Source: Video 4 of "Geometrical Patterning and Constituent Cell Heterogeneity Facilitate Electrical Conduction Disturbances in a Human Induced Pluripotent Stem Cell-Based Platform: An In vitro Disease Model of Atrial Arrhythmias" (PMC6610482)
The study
The authors turn human induced pluripotent stem cells (line 201B7) into atrial-like cardiomyocytes with all-trans retinoic acid, grow them as flat sheets in silicone moulds of different shapes, with or without human atrial fibroblasts, and map electrical activity under pacing.

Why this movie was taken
It belongs to a series in which one kind of preparation is paced at different rates. Here it is cardiomyocytes alone in the narrow isthmus mould, where a strand 1 to 2 mm wide opens abruptly into a circular area (6 mm radius), under constant field pacing at 6 Hz. The pacing site is beyond the left of the field; the wide area is on the right. Cells carry the voltage dye FluoVolt, and blebbistatin suppresses contraction. The grey image is the preparation; the colour overlay presumably shows the processed voltage signal, but its scale is not given. Camera field 5.76 × 4.8 mm, about 30 µm per pixel; recorded at 5 or 10 ms per frame, playback timing not stated.

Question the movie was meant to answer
How does electrical activity travel from the strand into the wide area at this pacing rate?

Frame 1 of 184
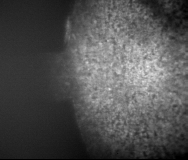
A continuous sheet of atrial-like cardiomyocytes fills the wide area and narrows, upstream, into a strand that the frame shows as roughly 1.5 mm across at its mouth. In such sheets each cell fires when sodium current lifts its membrane past threshold, and gap junctions pass that current on to resting neighbours, so excitation travels as a wave. Calcium and potassium currents then shape repolarisation; atrial-type cells generally repolarise sooner than ventricular ones, which lets them follow faster rates.

The opening is the weak point. The few cells at the end of the strand must charge many more cells ahead and to both sides, a source-sink mismatch that can slow, bend or block the wave. Pacing at the stated 6 Hz would leave only about 167 ms per beat, so sodium channels may not fully recover and each wave may carry less current into the opening. The experiment asks whether every beat gets through, and along what path.

For now no voltage signal is overlaid on the tissue, so the sheet is probably between displayed activations, though a display threshold could hide weak ones. The wide sheet looks confluent but mottled; the strand is much dimmer, from less dye, fewer cells or uneven light, so activity there may be hard to detect.

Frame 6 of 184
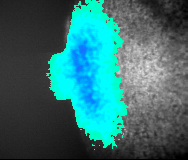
The paced impulse gets through the opening: cardiomyocytes at the strand's mouth depolarise first, in patches, and excitation then fans into the wide area, so this beat is not blocked by the source-sink mismatch. The front advances about 0.5 mm per movie frame, or roughly 5 to 10 cm/s if each movie frame is one camera frame, and spreads sideways along the walls at least as fast, reaching one edge of the field. Each newly fired cell presumably adds its own sodium current, so the source grows as the wave widens.

The leading edge is nearly straight rather than strongly bowed forward. Forward conduction may be slowed relative to sideways spread, or cells may align along the wall; one beat cannot separate these. The signal deepens just inside the mouth, where cells have been active longest, probably marking stronger depolarisation. The strand's late appearance and abrupt upstream cutoff probably reflect weak dye signal, so conduction delay there cannot be read.

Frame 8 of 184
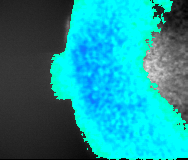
Excitation is now running around the wide area's flanks faster than it crosses the middle. Over these two frames cardiomyocytes straight ahead of the strand fire only about 0.8 mm farther on, while the front advances roughly twice as far through one flank and also leads on the other. The nearly straight front has therefore become concave, cupping a still-unactivated region on the axis.

Simple radial spread from the mouth would bow the front outward, so this shape supports slower forward conduction. The cells ahead may be less recovered from the previous beat, with fewer sodium channels available, or less well coupled; alignment along the walls could also favour the flanks. Uneven dye could shift when each region crosses the display threshold. Because depolarised cells now border the lagging region on three sides, their currents should converge on it and help it fire.

The activated tissue behind remains depolarised, with strong signal spreading outward and no clear repolarisation yet.

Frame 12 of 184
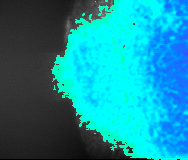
The excited flanks have closed in on the lagging cardiomyocytes, and every part of the wide area in view has now fired. The cupped front sharpened into a narrow V, advancing about 0.5 mm at its tip, then the remaining wedge, roughly 0.8 mm deep, activated within a single movie frame. That jump fits converging current from both sides, as suggested earlier, although the tip of a closing V also moves faster than either front; it argues against lasting block on the axis. The meeting fronts probably extinguish each other, since each runs into refractory cells.

The strongest depolarisation now sits far from the mouth, while the upstream tissue is repolarising. Signal drops out first along both walls flanking the mouth, whereas cells at and just inside the mouth, which fired earlier, stay active and outlast wall tissue farther along. Recovery therefore does not simply retrace activation. Action potentials may be shorter near the walls, or weak dye signal there may cross the display threshold sooner. Uneven recovery matters because the next paced wave could meet tissue at different stages of readiness.

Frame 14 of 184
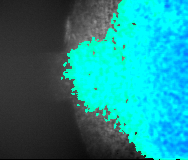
The whole sheet is now repolarising, as calcium current wanes and potassium currents pull the cardiomyocytes back toward rest. Depolarisation is weakening even in the last-fired tissue far from the mouth, while the strong patches just inside the mouth have faded.

Recovery is sweeping inward from both walls. The recovered zones have each advanced roughly 0.7 mm in two frames, leaving a tongue of still-depolarised cells on the axis, whereas signal has retreated only about 0.4 mm at the strand's end. Weak dye now looks a less likely sole cause: the recovered flanks are mostly no dimmer than the strand's end, which held its signal longer. Action potentials are probably shorter beside the walls, though signal scaling could contribute.

If each beat recovers this way, cells along the flanks regain sodium channels before cells on the axis. The next impulse would then find a readier path sideways, which could help explain the earlier concave front.

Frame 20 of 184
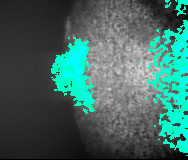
The next impulse has come through the opening before the previous one has fully cleared, so cardiomyocytes about 2 mm apart are at opposite ends of their action potentials. Near the strand, depolarisation fell below display in ragged islands, the axial cells last, as expected of slow repolarisation. The far tissue, which fired latest, is still recovering.

After three frames without signal at the mouth, a compact, sharp-edged patch of depolarised cells spans about 2.2 mm there, yet reaches only some 0.6 mm into the wide area. Again its front is flat and extends along both walls, so the preference for sideways spread recurs. The flanks' earlier recovery may contribute, but alignment along the walls fits equally well.

The beats arrive about 16 movie frames apart. If this is the next paced beat, each movie frame is close to 10 ms, favouring the lower speed estimate, about 5 cm/s. Whether the new wave slows will depend on how fully the cells ahead have recovered sodium channels; falling below the display threshold does not prove they have.

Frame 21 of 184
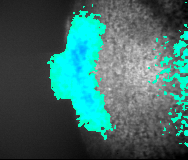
The new impulse is spreading sideways more than twice as fast as it moves forward. In one frame, depolarisation ran roughly 0.8 mm along each wall, but only about 0.3 mm ahead of the strand. The front is already slightly indented on the axis, while its flanks lead. This pattern now recurs, but it is probably not a fixed property of the sheet such as wall-parallel alignment alone: at slower pacing in the companion movies, the same sheet sends a straight or forward-bowed front. Slower axial recovery at this rate is the likelier cause. At 10 ms per frame, these advances correspond to roughly 3 cm/s forward and 8 cm/s sideways.

Depolarisation has strengthened in a wall-parallel band just inside the mouth, while the strand's end stays weaker despite firing no later. Its cells may depolarise less under the wide area's load, but weak dye signal is as likely.

Far ahead, the previous beat's signal is thinning into islands rather than retreating as an edge, and those reaching farthest upstream lie near the axis. About 1.6 mm separates them from the advancing front, so the remaining recovery must finish before the wave arrives.

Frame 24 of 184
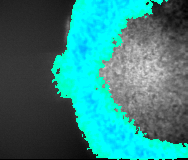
Forward conduction has almost stopped on the axis, leaving the impulse to travel around the flanks. Cardiomyocytes ahead of the strand activated only another 0.1 mm or so in three frames, nearly all at the start. Along one wall, excitation ran over 2 mm, and it also advanced along the other, so a still-unexcited core is now bordered on three sides.

Source-sink mismatch alone fits poorly: flank current should converge on the core and help it fire. The core is probably still refractory, even though the previous beat's signal ahead has disappeared, because sodium channels can recover later than voltage.

The previous wave crossed this same tissue, so permanent block is unlikely, and this stall points to recovery that differs from beat to beat. Depolarisation is already fading at the strand's end. Whether the core fires late or skips this beat is not yet visible.

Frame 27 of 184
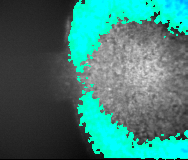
The axial impulse has failed, and excitation now survives as two separate limbs running along the walls. Cardiomyocytes at the strand's end dropped below display, then the band just inside the mouth thinned and broke into islands. Its inner edge withdrew about 0.4 mm on the axis without the core firing, so flank currents have not rescued it and forward conduction is blocked there, at least for now.

The axial cells stayed depolarised for only about seven movie frames, clearly less than the twelve or so of the previous beat. They also recovered before the flanks, reversing the earlier order, so late axial recovery is not a fixed property of these cells either. Current draining into the unexcited core, or incomplete calcium-current recovery, probably shortened these action potentials; beat-to-beat alternans is possible.

Farther on, both limbs are turning inward, advancing roughly 1 mm on one side and 0.4 mm on the other, with strong new depolarisation in the faster limb. If the core regains excitability, they could enter it from behind, a possible setting for reentry not yet seen.

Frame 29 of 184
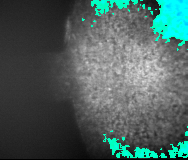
The two limbs of the blocked beat are now dying out from behind, and only one still pushes into the silent core. Repolarisation has swept along both walls away from the strand by roughly 1.5 mm in two frames, about as fast as excitation travelled there. Cells beside the mouth had kept their signal for seven to eight frames, but those far along one limb held it for only about five, so the activated zone shrinks as it travels and its tail catches up with its front.

One limb has broken into thinning remnants whose inner edge is withdrawing, so the inward turn I described there has not continued. On the opposite flank, a strongly depolarised patch, probably fired late, has pushed inward by about 0.2 to 0.5 mm, mostly in the first frame. That slow advance suggests cells ahead are only partly recovered, or that a small, curved front supplies too little current.

The core remains unfired, and depolarisation at the mouth has fallen below display. A path back toward the strand may be reopening, but no wave has entered it: reentry remains only possible.

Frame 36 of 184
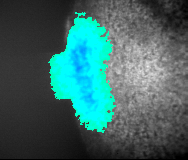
The blocked beat has died out without reentry in view, and a fresh impulse is entering through the strand. The one limb still pushing inward gained about another 0.3 mm near the field boundary, then its patch broke up on the flank, and by frame 32 the cardiomyocytes in view had all dropped below display. A circuit beyond the field cannot be excluded, but the new wave starts at the mouth, 15 frames after the previous one, as pacing predicts.

This beat enters tissue with no signal from a previous wave ahead of it. The axial core skipped a beat, so its sodium channels have probably had about two cycles to recover. In one frame excitation advanced roughly 0.4 mm on the axis and 0.6 to 0.8 mm along each wall, only slightly better forward than in the blocked beat. Its front lies about where that beat stalled, already faintly indented. If the core now fires, beat-to-beat alternation becomes likely; a second stall would instead point to a fixed local weakness.

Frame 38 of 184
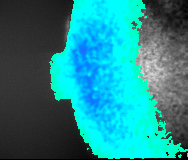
The axial core is firing on this beat, so the impulse has passed the place where the previous one stalled. Ahead of the strand, cardiomyocytes activated about 0.5 mm farther on in each of the two frames, or roughly 5 cm/s at 10 ms per frame. A fixed local weakness therefore cannot explain the block by itself. One conducted beat, one blocked and one now advancing suggests axial 2:1 conduction: a skipped beat probably gives these cells time to restore sodium channels. The next impulse will test that.

The flanks still lead, one by well over 1 mm, making the front concave again. This sideways preference survives the longer axial rest, yet slower pacing of the same sheet gives a straight or forward-bowed front, so alignment along the walls or uneven coupling cannot explain it alone. Axial cells may remain incompletely recovered even after skipping a beat, or flank cells may recover sooner because their action potentials are shorter. The fastest edge may look faster than it is, because an oblique front sweeps quickly along the field boundary.

Behind the front, depolarisation has strengthened and spread outward from the band inside the mouth, with no repolarisation yet. The farther core has still to fire.

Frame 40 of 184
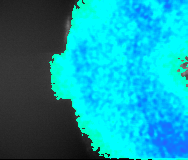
The axial core has now fired almost to the limit of the field, so this beat conducts where the last one failed. Cardiomyocytes ahead of the strand activated about 0.4 mm farther on in the first frame, as the flank fronts closed around them in a V, then about 0.9 mm in the next. Only a ragged remnant, some 0.3 mm deep, is still unexcited. Current converging from three sides probably hastens firing there, although the tip of a closing V also moves faster than either front.

The late jump repeats the first beat, two cycles earlier, which strengthens the case for axial 2:1 conduction. Repolarisation is also starting along both walls flanking the mouth while the strand's end stays active, and the strongest depolarisation has shifted to the far flanks. Late axial recovery was absent after the blocked beat, but it may belong to conducted beats. If so, this long axial action potential could leave the core refractory and block the next impulse.

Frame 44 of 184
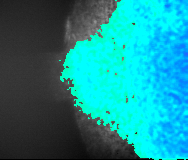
The axial core has finished firing, so this beat conducted through the whole area in view, and the sheet is now repolarising in the same order as the first conducted beat. The last unexcited remnant fired within one frame, and the strongest depolarisation moved to the far tissue, where it is already easing. Recovery is advancing inward from both walls, mostly in the last two frames, by roughly 0.5 to 0.9 mm, whereas the strand's end has retreated only about 0.3 mm.

Cardiomyocytes just inside the mouth are still depolarised about nine frames after firing, against seven in the blocked beat, and small gaps are opening 1 to 2 mm ahead of them first. Late axial recovery thus accompanies both conducted beats and not the blocked one, which strengthens the case for alternans. The long rest probably restored calcium current and lengthened these action potentials. The next impulse is due in about six frames, leaving the late-firing core little time to regain sodium channels.

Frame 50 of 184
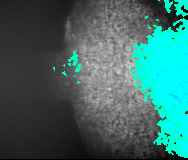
The next impulse is emerging from the strand while much of the late-firing far tissue is still depolarised, so it faces a short recovery interval like the one before the blocked beat. After two frames without signal at the mouth, scattered cardiomyocytes there and at the strand's end have reappeared, about 15 frames after the conducted wave entered.

Repolarisation first opened a gap 1 to 2 mm ahead of the mouth, leaving islands just inside it until frame 47. The last of these cells were therefore active for about 12 frames, versus seven in the blocked beat, strengthening alternans. They have rested only about 30 ms, at 10 ms per frame.

Farther on, the recovery edge barely moved on the axis, roughly 0.2 mm in three frames, while both flanks are breaking up, one faster. That axial tissue fired last, so it probably stays refractory longest. It lies about 1.6 mm ahead of the new activity, and a second axial block looks likely, though not yet visible.

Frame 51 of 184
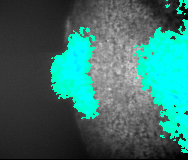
The new impulse has passed through the opening and recruited a compact band of cardiomyocytes, so the mouth itself is not where conduction fails. In one frame the scattered active cells became a continuous patch about 2.8 mm along the walls but only 0.6 mm into the wide area. Cells at the mouth, which fell below display only a few frames ago, have therefore regained enough sodium current to fire. Depolarisation is strongest in a narrow streak just inside the mouth, as before.

The front is nearly straight and parallel to the wall, barely notched on the axis. It is still about 0.4 mm short of where the blocked beat stalled, so block cannot yet be judged.

Ahead, the late-fired tissue remains broadly depolarised, its axial edge withdrawing only about 0.15 mm while the flanks continue to break up. Roughly 1.4 mm of repolarised tissue now separates the two waves, with its sodium channels perhaps still recovering. That arrangement closely resembles the start of the blocked beat.

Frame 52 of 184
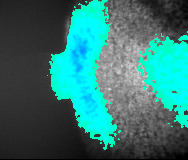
The new impulse is already losing speed on the axis while it races along the walls, as the blocked beat did at this stage. In one frame, cardiomyocytes ahead of the strand activated only about 0.2 mm farther on, whereas excitation ran 0.8 to 0.9 mm along each wall, reaching the edge of the field on one side. That is roughly 2 against 8 to 9 cm/s at 10 ms per frame; the conducted beat gained about 0.4 mm forward at a similar stage. The front is now indented on the axis, about 0.2 mm short of the earlier stall.

Depolarisation has strengthened in a wall-parallel band inside the mouth, so a weak axial source seems less likely than poorly recovered tissue ahead. There, the previous beat's signal is weakening and its flanks are shrinking, but its axial edge has withdrawn only about 0.1 mm, leaving a 1.3 mm gap. Cells in that gap probably have few sodium channels available. Slowing favours axial 2:1 conduction, but block is not yet established.

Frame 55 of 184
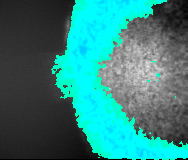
The axial impulse has stalled again, so conduction is now repeating a two-beat cycle: one beat crosses the core, the next stops inside the mouth. Cardiomyocytes ahead of the strand activated only about 0.1 mm farther on, all in the first frame, whereas excitation ran over 2 mm along one wall and about 1.8 mm along the other. By the last frame the stall extends beyond the axis: much of the oblique inner border has stopped too, and only the limbs' leading ends still advance.

The previous beat's far signal shrank to a few specks over the same frames, yet the core remains silent. This again fits sodium channels recovering later than voltage. Depolarisation inside the mouth peaked as the front stalled and is now easing, and the strand's end is fraying, so the source is weakening just as the core gains recovery time. Late firing from the flanks remains possible, but axial 2:1 conduction is now the best explanation.

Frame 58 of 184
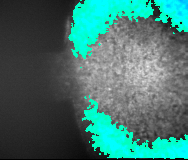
The axial impulse has failed for the second time, and the blocked beat again survives only as two limbs along the walls. Cardiomyocytes at the strand's end dropped below display, the band inside the mouth narrowed from both sides, and its axial part, continuous at frame 57, vanished in one frame, opening a gap of about 1.2 mm. Its inner edge had already withdrawn by roughly 0.3 mm while the core stayed silent.

Those axial cells were active for about seven frames, close to the first blocked beat and well short of the last cells in the intervening conducted one. On the axis, duration and conduction now alternate together, as alternans with axial 2:1 block predicts.

One limb is feeding a strongly depolarised patch that pushes inward about 0.3 to 0.4 mm per frame, already partly cut off as cells behind it repolarise. The other gained about 0.2 mm, then stopped. The first blocked beat's inward push died here too; reentry is not visible.

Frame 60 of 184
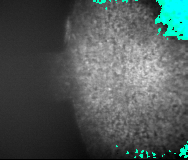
The second blocked beat is dying out from behind, as the first did 30 frames earlier. Along both walls, the strand-facing tail of depolarised cardiomyocytes retreated about 0.9 mm in the first frame. The rest of both limbs, more than 2 mm on each side, then fell to scattered specks in the next. Repolarisation thus overtook the earlier spread of roughly 0.7 mm per frame: cells beside the mouth had been active for seven to eight frames, those farther along for only about three to four. Action potentials are therefore probably shorter there, although weak signal crossing the display threshold sooner would look similar.

Only the late-firing patch on one far flank remains substantial, now separated in view from the limb that appeared to feed it. Its inner edge advanced about 0.2 mm, then almost stopped, and its strongest depolarisation is easing. The small source is probably failing against incompletely recovered tissue.

The core is still silent and no wave has turned back toward the strand. With the next impulse due in about five frames, the core again gains a long rest, so axial 2:1 conduction predicts passage.

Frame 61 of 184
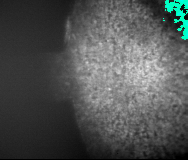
The second blocked beat's last inward push has failed: the late-firing patch is repolarising without recruiting the cardiomyocytes between it and the core. In one frame its strand-facing side withdrew about 0.3 to 0.6 mm and broke into branching remnants, its strongest depolarisation faded, and its edge toward the axis gained nothing. The specks left by both limbs along the walls disappeared too.

With its front halted, the patch had no newly fired cells to renew its sodium current, so its source probably dwindled as potassium currents restored resting voltage. The ragged break-up suggests uneven repolarisation between neighbouring cells, although noise near the display threshold could contribute. The remnants still touch the field boundary, so excitation may persist in the unseen wide area.

Within view, no wave has re-entered the core, matching the first blocked beat. The next impulse, due in about four frames, should again meet well-rested axial tissue.

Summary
Each atrial-like cardiomyocyte that fires passes current through gap junctions to resting neighbours, so every impulse leaving the strand must excite a much larger sheet. Fast pacing shortens the time for sodium channels to recover. Impulses first appear at the mouth in frames 4, 20, 35 and 50. Across the file they average 15.3 frames apart; at 10 ms per frame, which makes two slower companion movies exactly 4 and 5 Hz, that is 153 ms or 6.5 Hz rather than the stated 6 Hz. The frames are also identical to Supplementary Movie 5, so the rate label is uncertain.

The first impulse crossed the visible area by frame 10, its flanks closing on the axis. The second stalled just inside the mouth by frame 24, survived as two limbs along the walls, and was gone from view by frame 32. The third met repolarised tissue and conducted by frame 41. The fourth met a late-recovering wave (frame 51), stalled by frame 55 and left only remnants at frame 61. The remaining frames repeat this cycle: of twelve impulses, all six odd ones crossed the core and all six even ones were blocked.

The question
At this rate, excitation passes the mouth on every beat but crosses the axial core only on alternate beats. Conducted waves become concave as the flanks lead, then close on the axis (frames 8–10 and 38–41). Blocked waves stop ahead of the strand and continue only along the walls before dying out (frames 24–31 and 55–61).

Where excitation goes is clear; why is answered in part. In the companion movies the same sheet conducts every beat at about 3, 4 and 5 Hz, so neither the opening nor a fixed defect is sufficient for block. Rate-dependent refractoriness in the core, left by each conducted beat, is the best explanation. The opening may still contribute; a uniform-width sheet at the same rate would test that.

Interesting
First, the flank lead depends on rate. The front bows forward at about 3 and 4 Hz and is nearly straight at 5 Hz, but here the flanks lead on every beat. Fixed alignment along the walls is therefore not enough. On conducted beats, cells along the walls beside the mouth show signal for only 6–7 frames against about 12 just inside the mouth on the axis, so earlier recovery probably opens the flank path. I am fairly confident of the pattern, less of the cause; pacing from several sites, then staining actinin and connexins, would test it.

Second, alternans is spatially uneven. Axial cells just inside the mouth alternate between about 12 frames (conducted) and 7 (blocked), while one wall alternates slightly in the opposite sense, about 6.4 and 7.6, and the other hardly changes. The core already alternates by about one frame at 5 Hz, before any block. In simulated tissue, out-of-phase alternans steepens refractory gradients and can cause wave break [PMC3877395]. Thresholding could distort these durations; unthresholded traces and calcium imaging would test it.

Third, limbs of the blocked beats pushed inward but did not re-excite the core in view. In the companion movie at a shorter cycle, about 14 frames, a wave enters along one flank, rounds the core and returns to the mouth, so the same sheet can support reentry. The failure here is probably paths too short or fronts too weak, a guess that imaging the whole circle while varying rate, or stopping pacing after a block, would test.

